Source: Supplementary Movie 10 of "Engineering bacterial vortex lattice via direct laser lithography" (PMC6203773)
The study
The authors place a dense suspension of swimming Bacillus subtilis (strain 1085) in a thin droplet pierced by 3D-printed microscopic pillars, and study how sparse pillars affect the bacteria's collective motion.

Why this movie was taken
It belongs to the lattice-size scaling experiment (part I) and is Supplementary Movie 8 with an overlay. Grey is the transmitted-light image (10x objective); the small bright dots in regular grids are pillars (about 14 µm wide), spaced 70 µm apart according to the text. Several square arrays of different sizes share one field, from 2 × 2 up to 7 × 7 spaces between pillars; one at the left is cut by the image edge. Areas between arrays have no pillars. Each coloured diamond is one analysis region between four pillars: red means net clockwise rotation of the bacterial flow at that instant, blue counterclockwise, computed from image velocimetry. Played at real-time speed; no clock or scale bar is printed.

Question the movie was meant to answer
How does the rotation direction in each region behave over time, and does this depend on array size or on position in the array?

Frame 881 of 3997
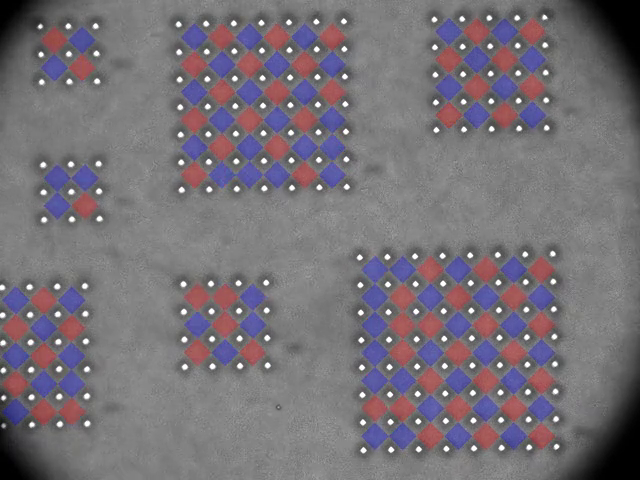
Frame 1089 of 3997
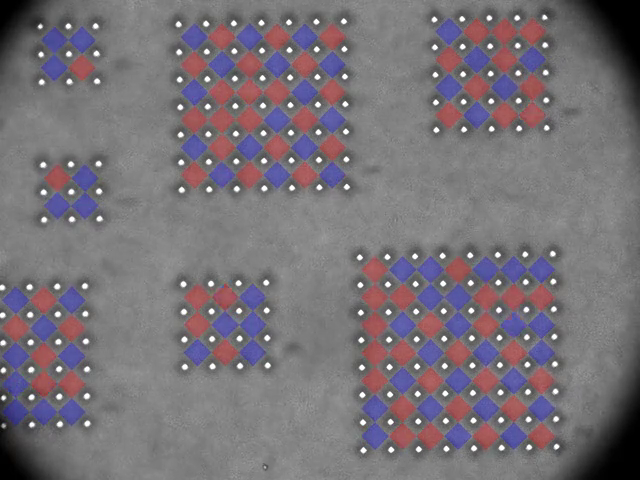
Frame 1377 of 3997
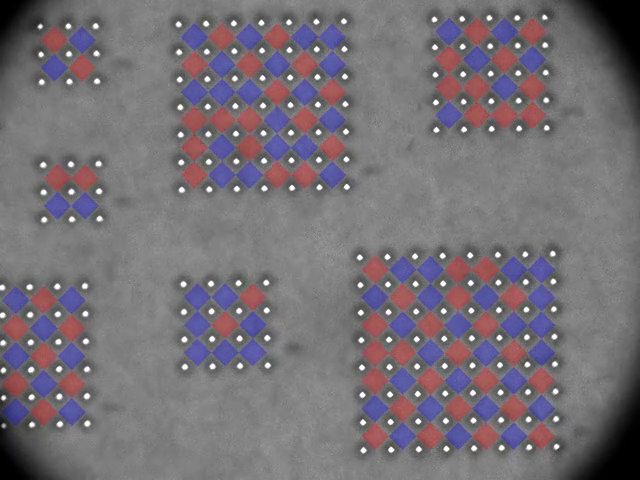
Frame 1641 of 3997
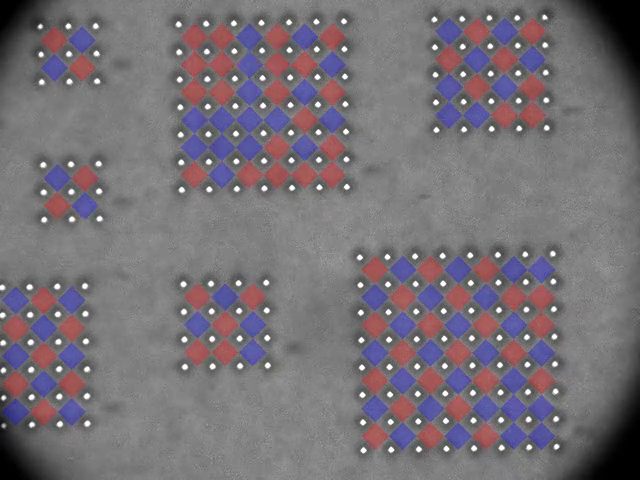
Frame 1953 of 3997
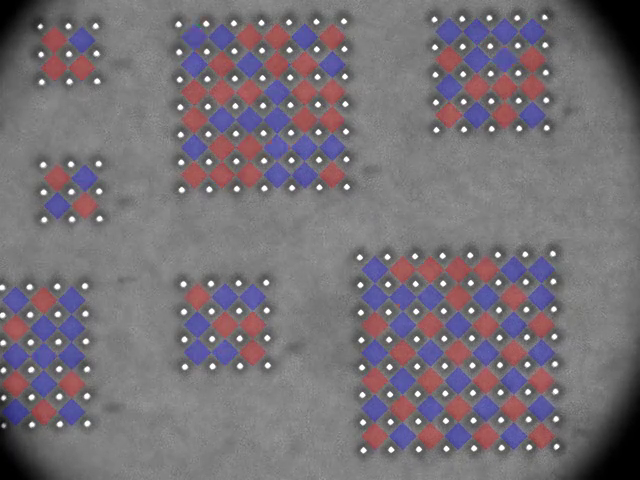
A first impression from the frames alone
Same checkerboard phase returns after order is almost erased, pointing to a fixed bias rather than flow memory. Seen: these arrays come back to one phase after disturbance; the 4 × 4 did so after scoring 5 of 16 near 2150 and showing a stripe at 2168. Known: an ideal even square array has two checkerboards equal by symmetry, so neither should be preferred. Inference: a state with little overlap with the old phase cannot easily store it in surviving neighbours, so small fixed irregularities of pillars or droplet may act as a weak field on individual vortices. A single return could be a coin toss; repeated returns make the question worthwhile.

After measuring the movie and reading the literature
One vortex checkerboard recovered; no fixed bias shown
In a small grid of bacterial whirlpools the alternating spin pattern nearly vanished once and came back the same way round, but a second recording of the same pillars gives no good evidence that a fixed flaw dictated the choice.

The test that would decide the cause, many restarts of swimming on one chip, cannot be run on these movies. What can be said is narrower.

Each space between four pillars holds a vortex that can turn either way. Neighbours prefer opposite senses, so an array has two mirror checkerboards. The question is whether one 4x4 array that lost its checkerboard and regained the same one was guided by a fixed flaw.

The loss is real. The 4x4 falls from mean order 0.78 to -0.375 at frame 2150, with 5 of 16 vortices in the old phase and neighbour order near zero for about 200 frames, then recovers to 14-15 of 16 by frames 2325-2339. Optical flow on the raw companion movie agrees with the overlay for 88-91% of regions in the 4x4, 6x6 and 7x7 on early frames, less in others; the raw movie ends before the event. The 7x7 and cut array were never erased after ordering, so 1 of 3 named arrays returned, once.

Supplementary Movie 9 shows the same pillar arrays next. Five of six shared arrays keep the same mean phase, p = 0.11 by coin toss; the upper 2x2 reverses. The 5x5 and 7x7 were still ordered when part I ended, so carry-over is enough for them. In arrays that switched, site preferences did not repeat (r 0.19, p 0.20), although injected moderate fields were recovered. Over all shared arrays they did (r 0.34, p 0.004), but arrays that never switched cannot separate stability from bias. The 4x4's own site residuals also repeat between halves of the movie (0.49), which slow memory could produce too.

During the erasure the old phase always kept a cluster of at least 3 sites, median 8 against 4 for the opposite phase. At the very bottom, however, the opposite clusters were larger, and no single site kept the old phase throughout frames 2100-2180. Re-seeding by shifting survivors is therefore an inference.

The best reading is noise-driven behaviour of a small two-state lattice with coupling and persistence; the paper already says perimeter fluctuations destabilise small arrays. A weak frozen bias remains possible, chiefly because the 6x6 ended part I disordered and opened part II in its old phase; the gap between movies is not given in the passages read. Field fits were inconsistent: the same 2x2 gave opposite fields in the two movies. No paper found reports phase return in such arrays.

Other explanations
1. Weak fixed array-level bias from pillars or droplet (the reader's idea), about 20%. For: 5 of 6 shared arrays keep phase (one-sided p 0.11); the 6x6 ends part I at -0.06 and opens part II at +0.94 in its old phase; raw zero-crossings over all arrays end in return 93 of 125 times, though these are mostly brief flickers in 2x2s and persistence also predicts them; the simplest fit gives a non-zero field for most arrays tested (6 of 7 at p<0.05). Against: the 2x2 reversal (1 of 6); the 5x5 and 7x7 were ordered at the end of part I, so memory alone keeps them; the fitted field of that 2x2 changes sign between movies (-0.13, +0.25); with longer memory terms the 4x4 field falls to 0.077, inside its null (90% 0.11).
2. Pure coin toss without survivors, about 10%. Symmetric models gave return fractions from 0.27 to 0.92 depending on memory terms, so they do not discriminate.
3. Overlay or sampling artefact, about 5%. Colours are unambiguous and match independent flow on early frames; the dip lasts about 200 frames.
4. Bacterial handedness favouring one corner spin in odd arrays, about 5%. 3x3 and 7x7 have mostly clockwise corners, 5x5 and both 1x1s counterclockwise.

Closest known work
Nearest, opened: PMC6203773 (source). Same data; flips, favourable directions and weak small arrays are reported. Left as new: the traced loss and same-phase return of one 4x4, and the comparison of phase for 6 shared arrays.
PMC11929451 (Vortex reversal is a precursor of confined bacterial turbulence; passages opened): single wells with two rotation states and reversals; notes systematic direction bias and removes it with symmetric top and bottom. Same: bistable rotation and concern about bias. Different: wells, not pillar arrays; a uniform handedness bias does not select a phase in even arrays (inference).
PMC4869837 (Wioland et al., bacterial vortex lattices) and PMC8488682 (Beppu et al., edge current and chiral pairing) were known from citations and could not be opened: untested leads.
Eight searches showed no paper on checkerboard phase return or a pinned phase in bacterial arrays.

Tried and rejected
Fixed-field kinetic Ising fit: significant against a simple null for 6 of 7 arrays, but opposite for the same 2x2 in the two movies. With longer memory terms the fits became unstable: part I 2x2 (-0.21) and part II 2b (-0.29) still exceed the 2x2 null (95% 0.158), while part II 5x5 (-0.41) and 6x6 (-0.19) point against their own phase. Not usable as evidence either way.
Site-residual correlation over all shared arrays: r 0.34, p 0.004, n 84, which counts for a repeatable site effect; but the strongest large-array values come from arrays that never switched, where stability and field cannot be separated, and it is not significant in switching arrays. Split-half residuals within part I repeat in the 4x4 (0.49) and 7x7 (0.50) but not in the 3x3, cut or 6x6 (-0.22, 0.01, 0.13); the 4x4 value counts for a site effect or slow memory. Power is low below site-field sd about 0.05.
Simulated return probabilities were too model-dependent. Common corner handedness was not consistent. Pillar position irregularities were not measured.

